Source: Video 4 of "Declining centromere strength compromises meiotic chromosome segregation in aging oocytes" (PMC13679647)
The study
The authors study centromeres and spindles in oocytes from young and reproductively older mice. One approach is to remove the centromeric histone variant CENP-A from young oocytes by TRIM-Away, in which an injected antibody and the ubiquitin ligase TRIM21 target a protein for degradation, and to film meiosis.

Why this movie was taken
It is the CENP-A TRIM-Away example; a separate movie shows the control. A fully grown, prophase-arrested mouse oocyte was injected with TRIM21 mRNA and a commercial anti-CENP-A antibody (Ab2), held in arrest for about 3 h, then released to resume meiosis. Microtubules are gray (mClover3-MAP4 microtubule-binding domain) and chromosomes magenta (H2B-mScarlet), in a single merged panel. Confocal z-stacks cover 70 µm, taken every 6 min at 37°C; how the stack is displayed is not stated. The printed clock is in hours, with 0.0 at germinal vesicle breakdown (GVBD), and runs to 15.9 h. Scale bar 10 µm.

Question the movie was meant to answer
How do the chromosomes and the spindle behave over time after GVBD in an oocyte treated to remove CENP-A?

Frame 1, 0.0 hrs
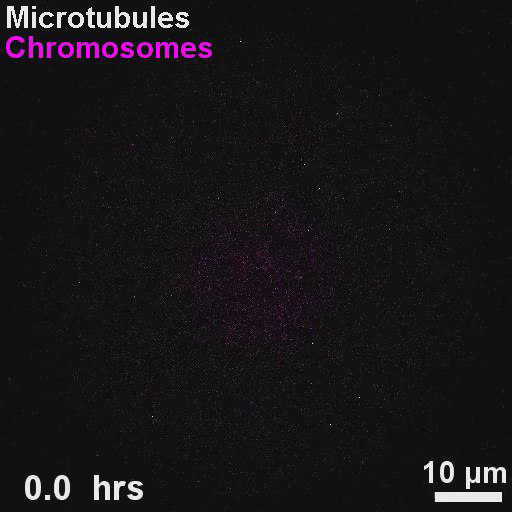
The cell is a fully grown mouse oocyte leaving prophase arrest. It carries 20 bivalents, each a pair of homologous chromosomes held together by crossovers and cohesin. Normally, after the nuclear envelope (germinal vesicle) breaks down, microtubules grow around the chromosomes from acentriolar organizing centres and sort into a bipolar spindle. Kinetochores, built on CENP-A chromatin, attach the bivalents to it. The spindle then moves to the cortex, and anaphase I sends half the chromosomes into a small polar body; in this study's control movie that split comes 7.4 h after GVBD.

Here TRIM21 and the anti-CENP-A antibody should have marked CENP-A for destruction during the arrest. The test is whether bivalents can still congress, align and segregate if the kinetochore's foundation is depleted; this movie carries no CENP-A label, so the extent of loss cannot be read from it.

The clock places GVBD here, yet the nuclear space still looks separate. H2B-mScarlet is faint and spread through a region a little over 20 µm across, about the size of a germinal vesicle, with no bivalents resolved, and the weak cytoplasmic MAP4 reporter is about a third dimmer inside that region than just around it. An envelope not yet freely open to the reporter would do this, as would a nuclear space without microtubules to bind it. No aster or spindle is detectable.

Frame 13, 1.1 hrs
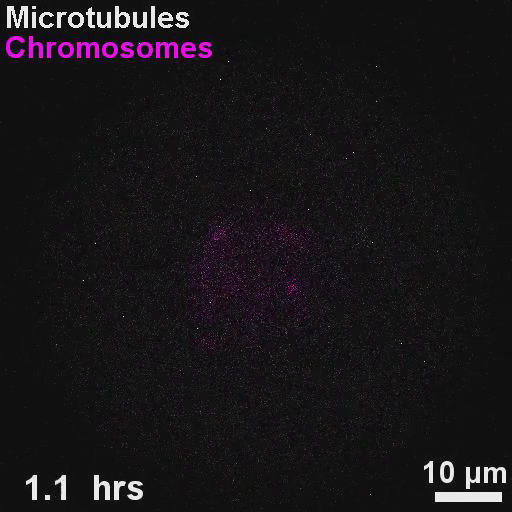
The chromosomes may be starting to condense, but they have not been gathered together and still appear enclosed. H2B-mScarlet stays an even haze until about 1.0 h and becomes patchier only at 1.1 h, with a few brighter clumps 2–4 µm wide, several near the edge of the region, which still spans about 20–22 µm. Condensin-driven compaction of bivalents would do this, though continued translation of the H2B reporter could also brighten the chromatin. Single bivalents cannot be resolved, and the clumps shift too much between time points to follow.

The haze has stayed confined for over an hour, and the MAP4 reporter remains roughly a fifth dimmer inside it. Together these suggest that an envelope or nuclear matrix barrier persists, so free H2B could still be part of the haze.

A faint MAP4 concentration has appeared about 6 µm outside the region, probably a cytoplasmic microtubule-organizing centre. No microtubule ball surrounds the chromosomes. In this study's control, microtubules already enclose compact chromosomes by 0.8 h, so this oocyte is late by its clock; that delay need not come from CENP-A loss.

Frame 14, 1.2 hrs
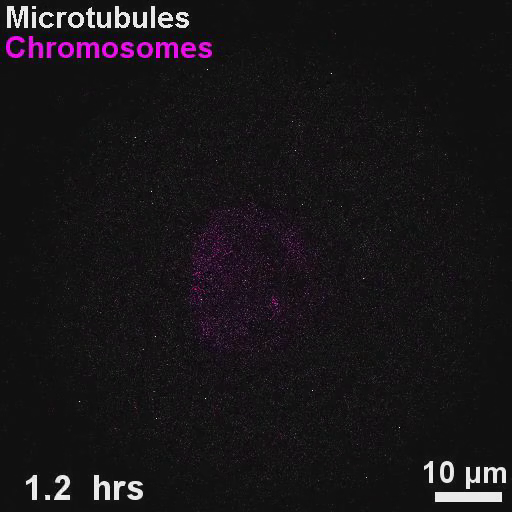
The chromosomes have not visibly moved closer together in these 6 minutes, and no spindle has begun to form that the reporter can show. The H2B-mScarlet region still spans about 20–22 µm, with its haze sharply bounded on one side and small dim gaps inside. One compact clump near the opposite side may be the one seen at 1.1 h, displaced by 2–3 µm, but most of the other bright clumps have softened or cannot be matched. The patchiness at 1.1 h may therefore be partly noise or focus, which weakens my reading of condensation.

The MAP4 reporter is still about a fifth dimmer inside the region than around it, which favours an envelope or matrix remnant keeping cytoplasm and chromatin apart over chromosomes loose in the cytoplasm. The faint reporter concentration persists about 7 µm outside, in nearly the same place, so it is more likely a real organizing centre than noise. Kinetochore function, the process most likely to suffer from CENP-A loss, is not yet being tested visibly.

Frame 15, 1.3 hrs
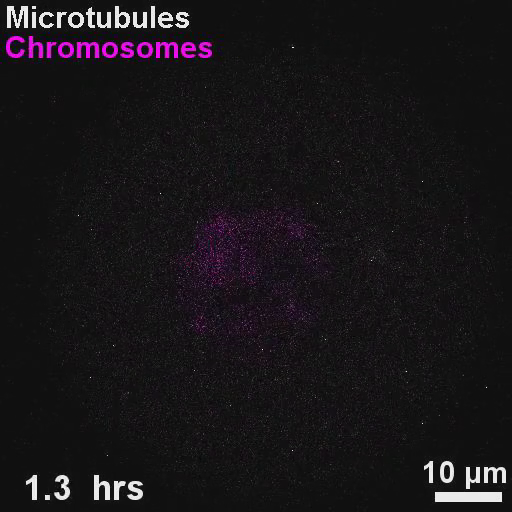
The chromatin remains ungathered, but its distribution has become less even. The H2B-mScarlet now lies in broad patches: the largest on the side that was sharply bounded, smaller ones around the rest of the region, and wider dim gaps between them. The edge that looked smooth at 1.2 h is now irregular, while the whole territory still spans roughly 21–23 µm. Condensing bivalents spread through the nuclear space would give such patches, but one 6-minute step at this signal level cannot establish directed movement.

The irregular edge might suggest bivalents loose in the cytoplasm, but the MAP4 reporter argues against that: it is still about a quarter dimmer across the territory, including the gaps between patches. A barrier of envelope or matrix is therefore more likely still in place. The compact clump seen at 1.2 h cannot be matched with confidence.

The reporter shows no microtubule ball among the patches. Its one clear concentration, about 8 µm outside the territory, is brighter than before, as a growing organizing centre would be. Nothing visible is yet pulling the chromosomes together, and CENP-A loss remains untested.

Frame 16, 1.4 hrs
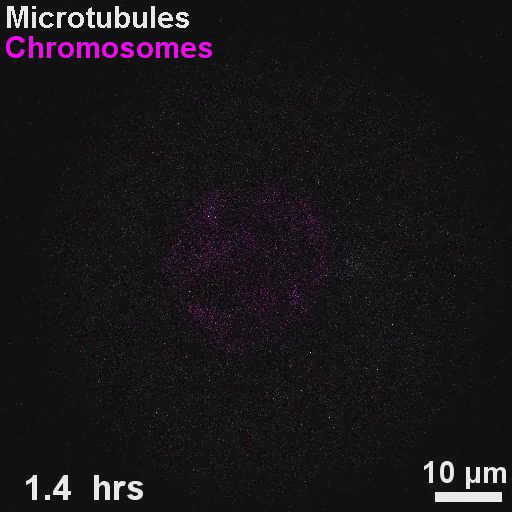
The chromatin is still ungathered, and nothing is visibly drawing it inward. The large H2B-mScarlet mass seen at 1.3 h is no longer dominant: the signal now lies in strands and patches, many near the periphery, around gaps several micrometres wide. The territory spans about 25 µm, slightly larger along one axis, so it has certainly not compacted. A wholesale rearrangement in 6 minutes may partly reflect a different focal level through the nucleus. Part of the boundary is again a thin, smooth arc.

The MAP4 reporter is still about a fifth dimmer throughout this territory. The smooth arc, the peripheral chromatin and the low reporter together look like a nucleus whose envelope or matrix is still largely holding, although the clock started 1.4 h ago.

The faint MAP4 concentration now lies about 3–4 µm outside the arc, closer than before, partly because it has shifted by about 3 µm and partly because the territory looks wider. It could be a cytoplasmic organizing centre approaching the chromatin. No microtubule ball is visible among the chromosomes.

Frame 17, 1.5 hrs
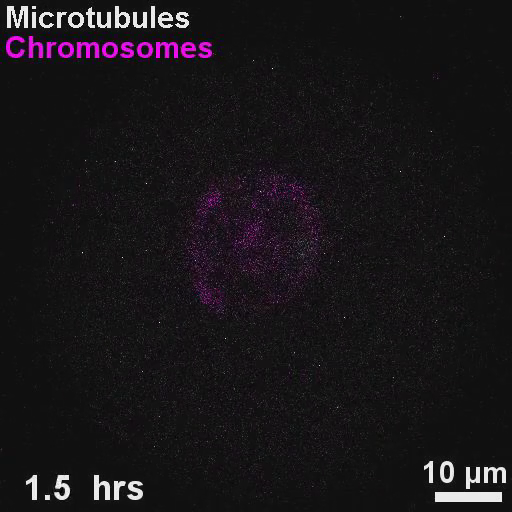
The nuclear space has probably just opened to the cytoplasm. Within these 6 minutes the MAP4 reporter inside the H2B-mScarlet region goes from about a fifth dimmer than its surroundings to about a third brighter, the first time it exceeds them. Reporter flowing in through a broken envelope and binding new microtubules near chromatin would do this. In this study's control the same reversal comes at 0.2 h, so by this measure breakdown here is more than an hour later than the clock implies; what delayed it is unknown.

The chromatin remains uncollected, mostly in a peripheral shell about 21 µm across, with one diffuse clump near the middle and dim gaps between. That is smaller than the 25 µm at 1.4 h but only back to the earlier span, so I would not call it gathering. The whole territory has also shifted by 3–4 µm.

The brightest MAP4 concentration, which lay outside the chromatin, now appears 1–3 µm inside its edge. If it is the same structure, an organizing centre may be moving in as the barrier fails, perhaps by dynein; overlap in depth would look the same. No bipolar spindle is visible, so CENP-A loss is still untested.

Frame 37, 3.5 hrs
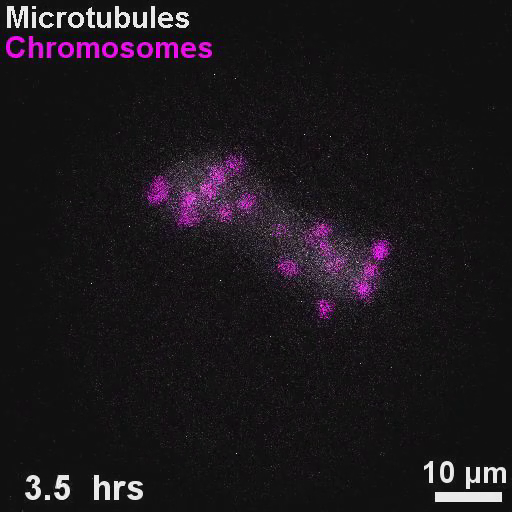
The oocyte has built a spindle, but it has stretched without gathering its chromosomes at an equator. From 1.6 h the MAP4 reporter climbs steadily among the chromosomes, while they compact into a territory about 17 µm across by 1.9 h. The brightest microtubule patch stays at the edge of this mass, so the organizing centre seems to have docked there rather than moved through it.

Elongation is then fast: the array reaches roughly 30 µm at 2.5 h and 43–45 µm by 3.2 h, then tilts and is slightly shorter. Chromosomes spread along it into two loose groups, now about 23 µm apart, with few between.

This is probably not anaphase: it is hours early, no metaphase plate preceded it, and some 16–18 resolvable bodies fit whole bivalents better than separated homologues, though overlap limits counting. KIF11 (kinesin-5) sliding elongates mouse oocyte spindles (PMC12457643); probably weakened kinetochores here neither restrain it nor hold bivalents centrally. In two control movies of this study the spindle stays near 30 µm or less, while an oocyte given a fifth of this antibody also stretches, to about 48 µm. An oocyte treated with a different anti-CENP-A antibody does not overstretch, so the stretch goes with this antibody treatment but is not proven to follow from CENP-A loss.

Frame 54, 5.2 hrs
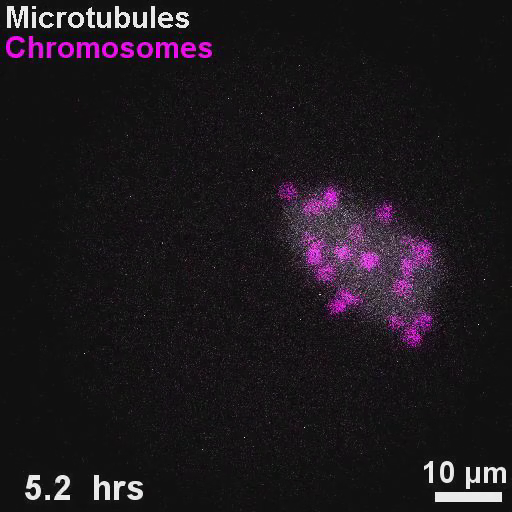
The oocyte has pulled its overstretched spindle back into one broader barrel, but the bivalents remain unaligned. Between 3.5 and 3.8 h the array shortens from about 40 to 30 µm and its thin waist fills in. It then stays roughly 30–34 µm long, so the remodelling is fast at first. Tilt in depth could explain some shortening, but not easily the wider middle.

The two chromosome groups merge with it, which supports my reading that their separation was not anaphase. About 19 bodies are resolvable at 5.2 h, close to the expected 20 bivalents. They keep changing position but stay scattered from end to end, many at the spindle's surface, and no plate forms. In control oocytes a rough equatorial arrangement is usual by now. Weak kinetochore attachments, leaving arms pushed by chromokinesins or sliding along microtubules, would probably do this.

The spindle has also moved about 15 µm off-centre, fastest after 4.9 h; this may be the start of actin-driven migration toward the cortex, though drift is possible.

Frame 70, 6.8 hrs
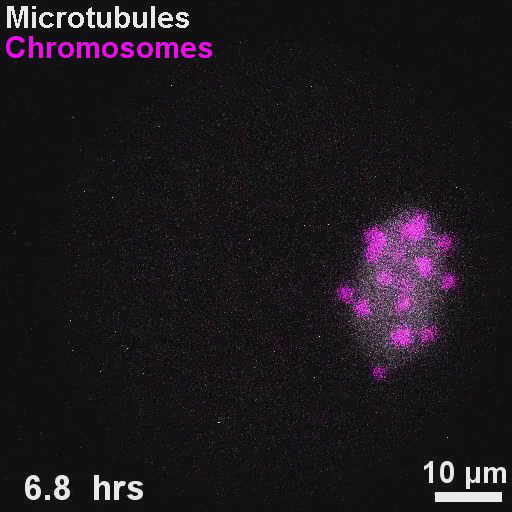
The oocyte is still moving its spindle outward, but its bivalents remain unaligned. The spindle shifts another 6–8 µm and now lies some 20 µm or more off-centre, while the faint cytoplasmic outline barely moves. That favours real migration over the drift I allowed at 5.2 h, probably actin-driven, which does not require kinetochores.

The spindle also turns by roughly 60°, more than half of it by 6.3 h, and now lies almost broadside to the nearest cortex. This need not be a defect: this study's control spindle also lies broadside near its cortex at this time. The array shortens by a few micrometres to about 25 µm, though tilt in depth may contribute.

At 6.3 h several bivalents cluster across the middle, with others at both ends, but by 6.5 h they have dispersed. Bivalents can therefore reach the equator without being held there, or merely overlapped in view. Their continued reshuffling, often at the spindle surface, fits weak or short-lived kinetochore attachments, with chromokinesins probably moving the arms. The control has held a compact plate since about 4.6 h. I see no segregation; the 13–15 bodies resolvable now probably reflect overlap.

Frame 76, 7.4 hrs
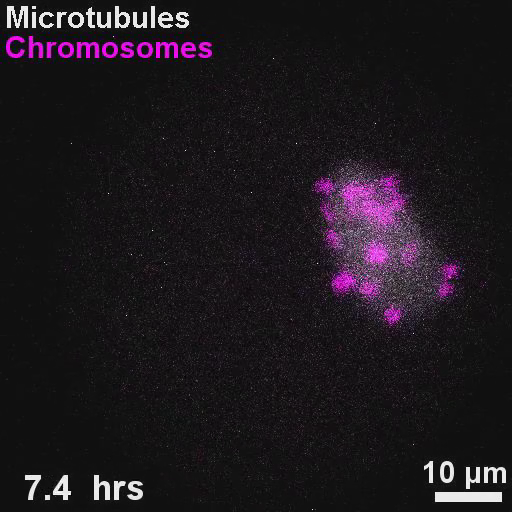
The oocyte is still reorienting a mobile spindle, but neither outward migration nor alignment has advanced. Mostly between 7.0 and 7.3 h, the spindle swings by roughly 40° and shifts about 7 µm, largely along the cortex and slightly back toward the cell centre. The net outward migration I favoured at 6.8 h is therefore not sustained. Uneven actin forces or cytoplasmic flow could move it this way, though whole-oocyte rotation is hard to exclude. The array dips to about 22 µm and then returns to 26–28 µm, a change that tilt in depth could explain.

The bivalents remain spread from end to end and have become lopsided: many crowd into one half by 7.3–7.4 h, leaving much of the other half sparsely occupied, with several at the spindle surface. Balanced pulling on sister-kinetochore pairs should centre bivalents, so this probably reflects weak or one-sided attachments. It does not look like anaphase, because no two matching sets separate.

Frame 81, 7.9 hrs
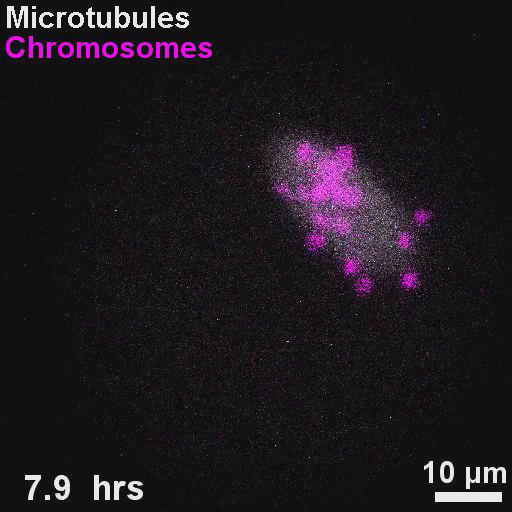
The oocyte's spindle is swinging again and has not settled near the cortex, while its bivalents stay badly unbalanced. After little net movement to 7.7 h, the spindle turns about 25–30° and shifts some 6–7 µm by 7.9 h, around the cell and several micrometres back toward its centre. Orbit and axis turn in the same sense by similar amounts, so rotation of the whole oocyte or its cytoplasm is a strong alternative to local actin pushing. Either way, there is no sustained outward migration.

The array stays about 25–28 µm long. Bivalents spread somewhat along its middle at 7.6–7.7 h, then most crowd into one half again; about five remain scattered toward the opposite end, some at or just beyond the detectable microtubules. The recurring lopsidedness makes chance overlap less likely and probably reflects kinetochores too weak to centre or hold bivalents. With no plate and no two matching sets separating, this is still not anaphase, which could still come later.

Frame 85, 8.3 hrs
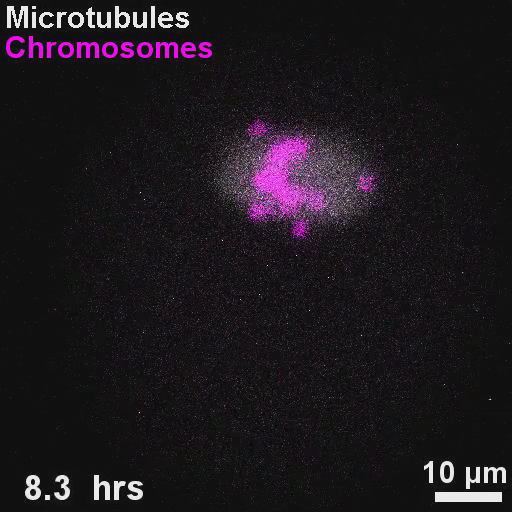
The oocyte's bivalents are drawing together across the spindle, the closest approach to alignment since 6.3 h, though not a true plate. Until 8.1 h about half a dozen lie scattered in the sparsely occupied half or outside the microtubules. By 8.3 h most occupy a curved transverse band slightly to one side of the middle, leaving one near the far end and a few at the spindle surface. Chromokinesins pushing arms, or residual kinetochore function if CENP-A loss is incomplete, could gather them. The array also shortens from about 29 to 23 µm, so tilt may exaggerate the gathering. At 6.3 h a similar cluster dispersed, so persistence is the test.

The spindle turns some 35–40°, mostly after 8.1 h, while orbiting about 30° in the same sense at roughly constant distance from the cell centre. This repeat strengthens rotation of the oocyte or its cytoplasm over local cortical migration. No matching sets separate, so anaphase has not begun.

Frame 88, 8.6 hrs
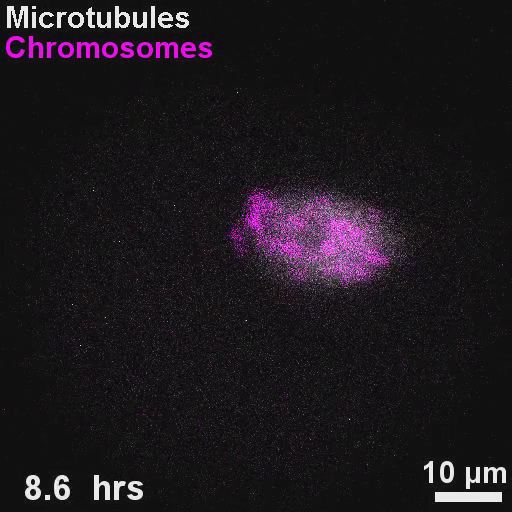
The oocyte has probably just entered anaphase I, though in a disordered way. The bivalents hold their transverse band, about 8 µm thick, for one more time point at 8.4 h, with a few stragglers. The band then breaks up within 6 minutes, spreading to about twice that thickness at 8.5 h, and by 8.6 h chromosomes span about 24 µm. A denser group lies toward one end, a looser one at the other, with bodies between. The synchronous spread and dimmer H2B clumps fit separase cutting arm cohesin and releasing homologues. The timing also fits: this is about 7 h after the MAP4 reporter entered the nuclear space, much as in this study's control. There, however, two clean sets part from a tight plate. If this is anaphase, it began with stragglers and an off-centre band, suggesting a weak or satisfied checkpoint.

The alternative is that the band was never held and dispersed again, as at 6.3–6.5 h, with tilt adding to the apparent spread. The sets are unequal and poorly separated, so only lasting separation would settle it.

The spindle lengthens to about 28 µm at 8.5 h but is back near 24 µm by 8.6 h, and it shifts about 10 µm; the faint cytoplasmic outline shifts too, so this need not be migration.

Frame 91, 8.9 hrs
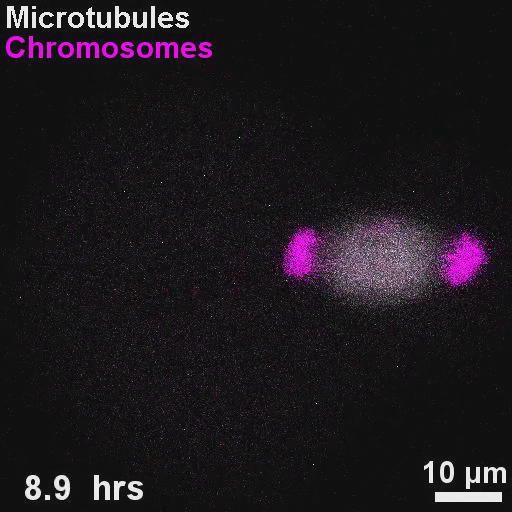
The oocyte has carried out anaphase I: lasting separation settles the doubt I left at 8.6 h and rules out another dispersing cluster. The two H2B-mScarlet groups move apart from roughly 13 µm to 19–20 µm by 8.7 h, 23 µm by 8.8 h and 24–25 µm now, so most movement comes early. Both condense into compact masses of similar area, although their chromosome numbers cannot be counted.

The chromosomes now cap a broad microtubule barrel, with little MAP4 signal beyond them. This fits homologues reaching the poles, with midzone sliding probably helping to push them apart. Such efficient collection suggests that substantial kinetochore function remains, or that other forces compensate, so unstable alignment did not prevent bulk segregation. Faint H2B patches trail between the sets, and one persists weakly at the barrel's side, possibly a laggard.

The whole apparatus also moves outward by about 10 µm, placing the outer set near the probable cortex, but no polar body is yet distinguishable.

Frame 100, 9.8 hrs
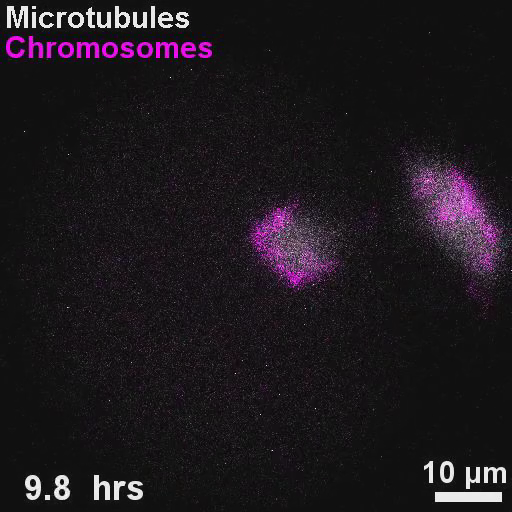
The oocyte is completing its first division and is probably already building meiosis II microtubules. From 9.1 to 9.5 h the broad barrel narrows, first toward the inner chromosome set, then brightens and bends, so the two sets draw from about 24 to 19 µm apart in a straight line before parting to about 28 µm by 9.8 h. This fits a contractile ring squeezing and bundling the midzone, which buckles as the division closes, although no membrane is labelled. By 9.7 h only a faint bridge remains, and by 9.8 h it is undetectable.

MAP4 signal now surrounds each chromosome set instead, and the compact masses open out quickly after 9.5 h: the inner chromosomes curve around a microtubule cluster 12–15 µm wide, the outer ones spread along an array over 20 µm long. CDK1 reactivation and chromatin-driven assembly would do this without interphase.

The outer set lies beyond the faint cytoplasmic disc, so it is probably in a polar body. It looks larger from 9.2 h, but spreading could explain this as well as unequal segregation. The possible laggard is not traceable.

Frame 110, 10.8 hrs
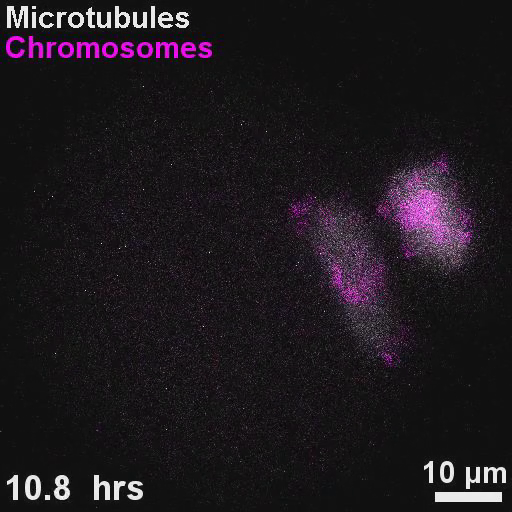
The oocyte has built its meiosis II spindle, but some chromosomes remain stranded at its ends. The compact microtubule cluster becomes an array about 23 µm long by 10.0 h, then grows little. Its long axis first points broadly toward the presumed polar body, then swings about 60° by 10.2–10.3 h, some 45° of it in the 6 minutes after 10.0 h. Afterwards it stays roughly tangential to the probable cortex, the usual orientation in arrested mouse eggs. Cortical actin forces probably turned it, though rotation of the whole cell could contribute.

Many chromosomes gather in a loose, shifting group near or to one side of the spindle middle, while small groups persist near both ends, often beyond detectable microtubules. Polar stragglers lasting over half an hour suggest weak kinetochore capture or centring, as in meiosis I; they could be intact sister pairs or prematurely separated chromatids. This study's control forms a tight plate within about half an hour of rebuilding its spindle, so the lack of one after an hour is unlikely to be mere earliness.

The outer set also keeps its microtubules, but these round up to 13–17 µm around scattered chromosomes, as if confined by a polar body or seen end-on. No second segregation is visible.

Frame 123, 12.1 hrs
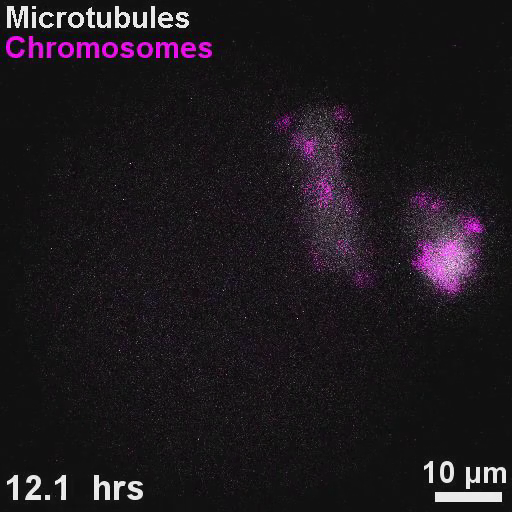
The oocyte keeps its meiosis II spindle but fails to hold chromosomes at the equator. A compact central group lasts until about 11.5 h, then loosens by 11.7 h. By 12.1 h chromosomes are strung from end to end, with one modest clump still near the middle and small bodies flanking both poles. Microtubules alone evidently do not centre them; weak or short-lived kinetochore attachments probably let them slip, as in meiosis I, though single chromatids could behave the same way. Mouse oocytes lacking the kinetochore protein Ndc80 likewise often build a stable bipolar meiosis II spindle with massively misaligned chromosomes (PMC7253481). The spindle stays about 25–28 µm long apart from a brief, probably tilt-related shortening, and no two sets separate, which fits metaphase II arrest.

The probable polar body's microtubules lengthen to about 22 µm at 11.0 h, then round up again. It overlaps or touches the spindle from about 11.1 to 11.9 h, then lies clear of it. The two shift in opposite directions, so whole-oocyte rotation cannot explain everything; the spindle or polar body moves independently.

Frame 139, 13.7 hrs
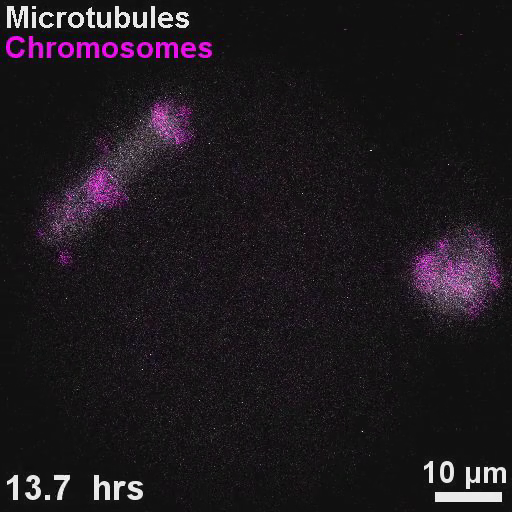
The oocyte stays in a metaphase II-like state, but its spindle travels far around the cell while its chromosomes remain uncentred. The spindle moves roughly 100° around the probable cortex, turning by a similar amount so that it stays tangential, while the polar body barely moves. The two end some 50 µm apart, up from about 20 µm. Actin-driven sliding, or the egg rotating after separating from its polar body, could do this.

The spindle thins and stretches from about 26 to 33 µm by 13.4 h. A loose band at 12.6 h disperses by 12.9 h; later chromosomes cluster at one pole and off-centre. At 13.7 h these clumps are about 14 µm apart and not widening, with a straggler beyond the opposite pole, so this is poor chromosome centring, probably not anaphase II.

The polar body's microtubules extend to about 30 µm, bend at 13.4 h, then look round and brighter. This suggests an end-on view and weakens my 10.8 h idea of tight confinement; its compartment is probably large.

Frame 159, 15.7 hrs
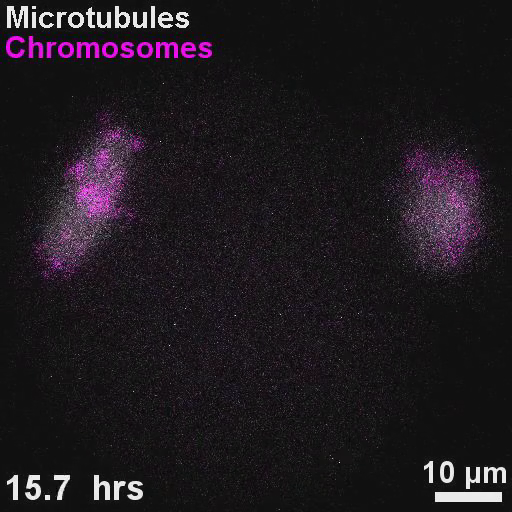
The oocyte appears to remain arrested in a metaphase II-like state, with a durable spindle that cannot hold its chromosomes at the equator. A central cluster at 14.0 h becomes a slanted band by 14.4 h, then breaks into scattered groups along the spindle's surface. By 15.0 h two groups lie near opposite ends, resembling anaphase, but chromosomes occupy the middle again at 15.4 and 15.7 h, so this was not lasting segregation. Repeated gathering and loss, with polar stragglers throughout, fits weak kinetochore capture or single chromatids; H2B cannot distinguish these. The spindle stays about 26–32 µm long, widening and narrowing.

The polar body's chromosomes also remain condensed on microtubules, without a plate. That array alternates between round and elongated, probably because it tilts. From 15.0 to 15.4 h it and the spindle orbit in the same sense, then partly reverse, while staying about 50 µm apart. Rotation of the egg and polar body together explains this better than independent spindle sliding, unlike the earlier long excursion.

